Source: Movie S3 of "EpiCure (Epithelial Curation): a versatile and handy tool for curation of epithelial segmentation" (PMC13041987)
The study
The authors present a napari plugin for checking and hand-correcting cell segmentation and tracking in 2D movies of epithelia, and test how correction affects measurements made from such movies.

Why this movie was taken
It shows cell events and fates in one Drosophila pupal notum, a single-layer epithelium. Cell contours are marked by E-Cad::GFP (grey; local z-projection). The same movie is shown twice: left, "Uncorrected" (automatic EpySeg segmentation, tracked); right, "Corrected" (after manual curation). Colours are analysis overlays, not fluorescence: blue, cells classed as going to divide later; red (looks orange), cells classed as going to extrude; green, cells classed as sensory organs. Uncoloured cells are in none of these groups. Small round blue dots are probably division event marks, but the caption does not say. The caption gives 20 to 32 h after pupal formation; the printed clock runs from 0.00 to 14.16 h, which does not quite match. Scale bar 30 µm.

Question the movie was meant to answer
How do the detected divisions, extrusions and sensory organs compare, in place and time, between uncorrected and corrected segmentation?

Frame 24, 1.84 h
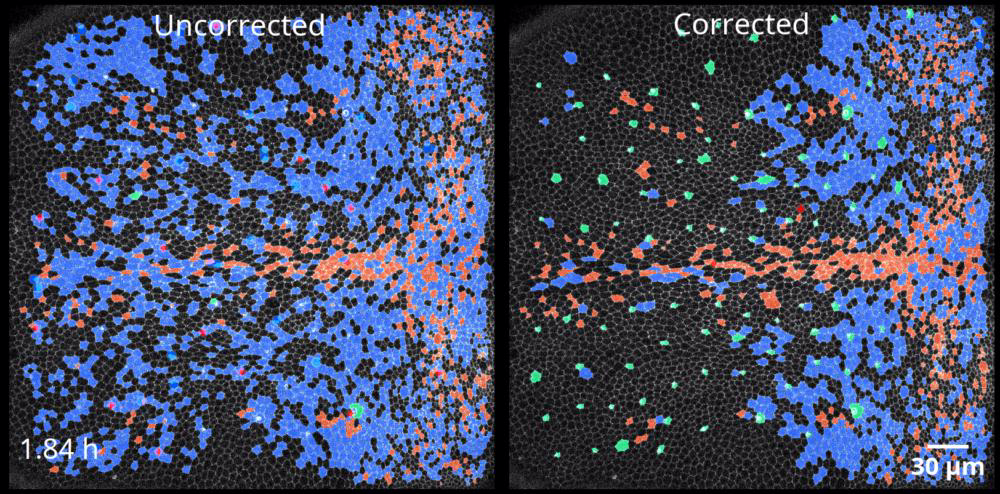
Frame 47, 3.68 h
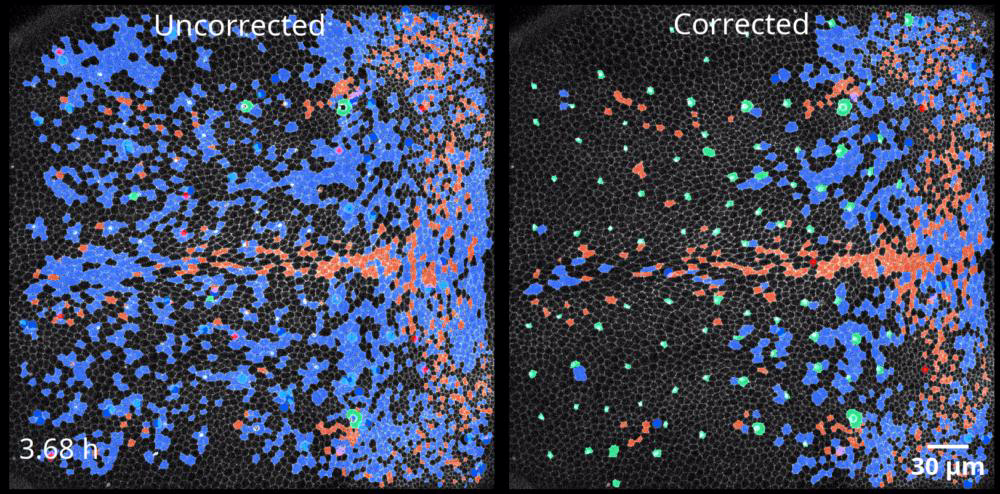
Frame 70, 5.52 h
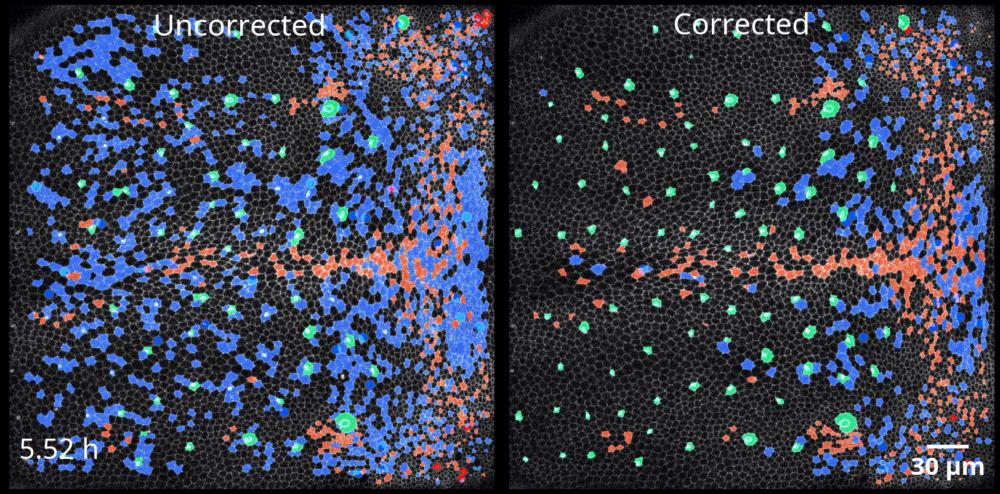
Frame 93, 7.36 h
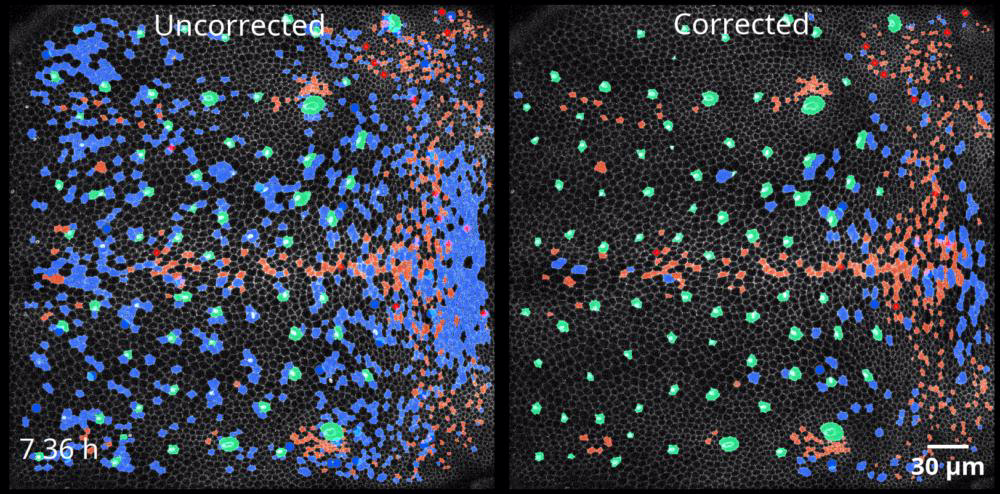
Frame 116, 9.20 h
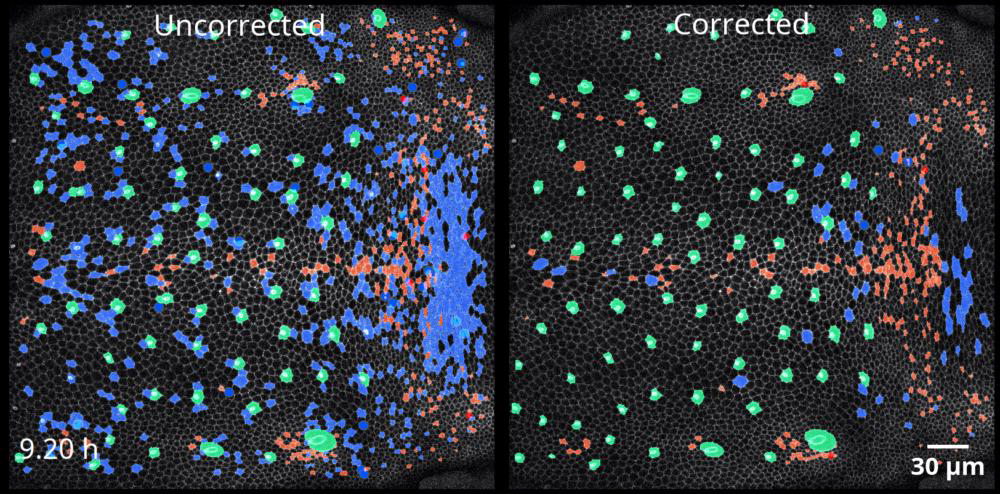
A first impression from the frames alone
Doomed cells beside the large organs sit on one side only, mirrored left and right. On both flanks the doomed cells form a compact patch on the anterior-lateral side of the large organ. The medial and posterior sides have few or none while the organ enlarges several-fold (seen). The patch is already labelled by about 0.4 h, before most of the growth, and many of its cells survive past 9 h (seen). A growing organ squeezing its neighbours equally should doom cells all around it, so simple isotropic crowding explains this poorly. Possible causes are directional compression by tissue flow, a lateral patterning boundary, or the remains of the proneural cluster or lineage on that side (inference). The second large organ, further anterior, lacks an equally dense patch although it also enlarges, so size alone may not be enough.

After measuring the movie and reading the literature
Doomed cells flank one side of large bristles
In one fly pupa, 52 of the 53 marked cell deaths near the two rear large bristle organs fell on the outer-to-front side, where the tissue had been shrinking before those deaths began, but other equally shrunken spots lost no cells, so squeezing alone does not explain it.

Untested first: one animal, no perturbation, no signalling marker and no lineage tracing. A matched-compaction test also went partly against the mechanism I favour.

During metamorphosis the single-layered back epithelium of the fly loses many cells, mainly at the midline and posterior. The first reader saw a mirrored group of doomed cells beside the rear large bristle organ, apparently the posterior dorsocentral macrochaete. In this pupa it is real. Of 53 marked extrusions within 30 µm of the two organs, 52 lie from anterior to posterior-lateral, and 1 in the posterior and medial octants. Left and right agree, and the uncorrected map shows the patch too. Two details change: it centres laterally, and it is sparse at 0.4 h, filling in by about 3.7-5.5 h as blue cells disappear there.

Why one side? I followed tissue flow on the overlay-free movie of what appears to be the same pupa. Lateral of the organ the tissue fell to about 0.6 of its area by 7.4 h, and medially it grew 1.2-1.3-fold. The lateral side was already near 0.7 at 5.5 h; the first patch deaths came at 7.5-8.2 h. Surviving lateral cells shrank too on the overlay-free panel, though the coarser overlay panel showed no clear difference. Directional compression, one of the reader's candidates, thus precedes and coincides with the patch; equal squeezing by the organ fits poorly.

Compression is not sufficient. Away from the posterior organs, the most compacted tissue had no doomed patch (0 of 31 grid points at 7.4 h, 0 of 34 at 5.5 h). Tissue lateral to the anterior organ fell to about 0.73 with no doomed cells, although that organ grows several-fold. Without the posterior organs, the link between compaction and doom is weak at 5.5 h (-0.19) and modest at 7.4 h (-0.31). A local difference, perhaps in patterning or survival signalling, must therefore add to or replace compaction; this is inference. The organ may contribute, and curvature may exaggerate the strain.

The source paper displays the data but does not describe the pattern in the passages and figures I read; Fig. 4B shows only the first frame. The nearest paper opened, PMC12992536, ties notum death to midline compaction and pools peripheral deaths. What remains as new is the one-sided patch and the compacted tissue that survives. A directly relevant paper on apical area and apoptotic pattern could not be read, so I class this as a new case of a known kind.

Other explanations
1. A lateral patterning domain or local survival-signal difference is the main cause, with compaction incidental or permissive (35 %). For: equally compacted tissue away from the pDC has no doomed cells. Against: nothing direct; no fate or signalling marker exists here. Fig. S5A shows stripe-Gal4 in another notum as two medial bands, not evidently this patch.

2. The growing organ crowds its neighbours (12 % as main cause, contribution not excluded). For: the patch abuts the larger organ, and compaction is deepest there. Against: 1 of 53 deaths on the posterior and medial sides, medial tissue expands, and the aDC grows several-fold with 2 deaths each side.

3. Proneural cluster or lineage remnant (about 5 %): untested, no lineage data.

4. Projection foreshortening on a curved back: may exaggerate the lateral compaction, not tested directly. Tissue nearer the image edge is not compacted in the map. It cannot produce the deaths.

5. Labelling artefact (under 3 %): same patch in the uncorrected panel and on both sides, and the top patch shrinks cell by cell beside the intact organ.

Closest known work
Nearest opened: PMC12992536 (passages). Notum, 18-30 h, PIV compaction maps; a midline compaction zone drives mechano-sensitive elimination; aDC/pDC bound the 'periphery', whose deaths are pooled. Same: compaction co-located with death. Left as new: the one-sided patch on the pDC flank, and off-midline compacted tissue without death.

PMC13687027 (passages): stereotyped symmetric death pattern, regional caspase sensitivity, apical area predictive of death; regions lateral to the midline described as having little or no physiological death. No macrochaete-flank patch in the passages read.

PMC4811803 (passages): symmetric, spatially regulated delaminations; maps of 40 µm patches with macrochaetae marked. I could not view these maps; a local peak may be there.

PMC9233712 (passages): reproducible extrusions at midline and posterior. PMC10323232 (passages): stereotypical extrusion patterns.

Not readable: PMC6331351 (Moreno 2019) and PMC8221813 (Valon 2021), not in the open collection. Cachoux et al., 'Epithelial apoptotic pattern emerges from global and local regulation by cell apical area', was seen only in a reference list and no search was left. It is the likeliest place for this patch to be already mapped.

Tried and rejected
- By-product of manual correction: rejected.
- Organ size alone: rejected, aDC grows several-fold with 2 deaths each side.
- Compaction as a sufficient cause: rejected, 0 of 31 and 0 of 34 strongly compacted grid points away from the pDC were doomed.
- Side difference in survivor cell size from the overlay panel: not seen there; found only on the overlay-free S2 panel. The two measurements disagree, and cells are a few pixels wide.
- Doomed cells start small: not supported (9.1 and 16.1 µm2, n = 6 and 7).
- Patch fully labelled at 0.4 h: rejected.
- stripe domain: not supported by Fig. S5A, not tested.
- Searches for macrochaete-associated or dorsocentral death and tendon cells gave no report.

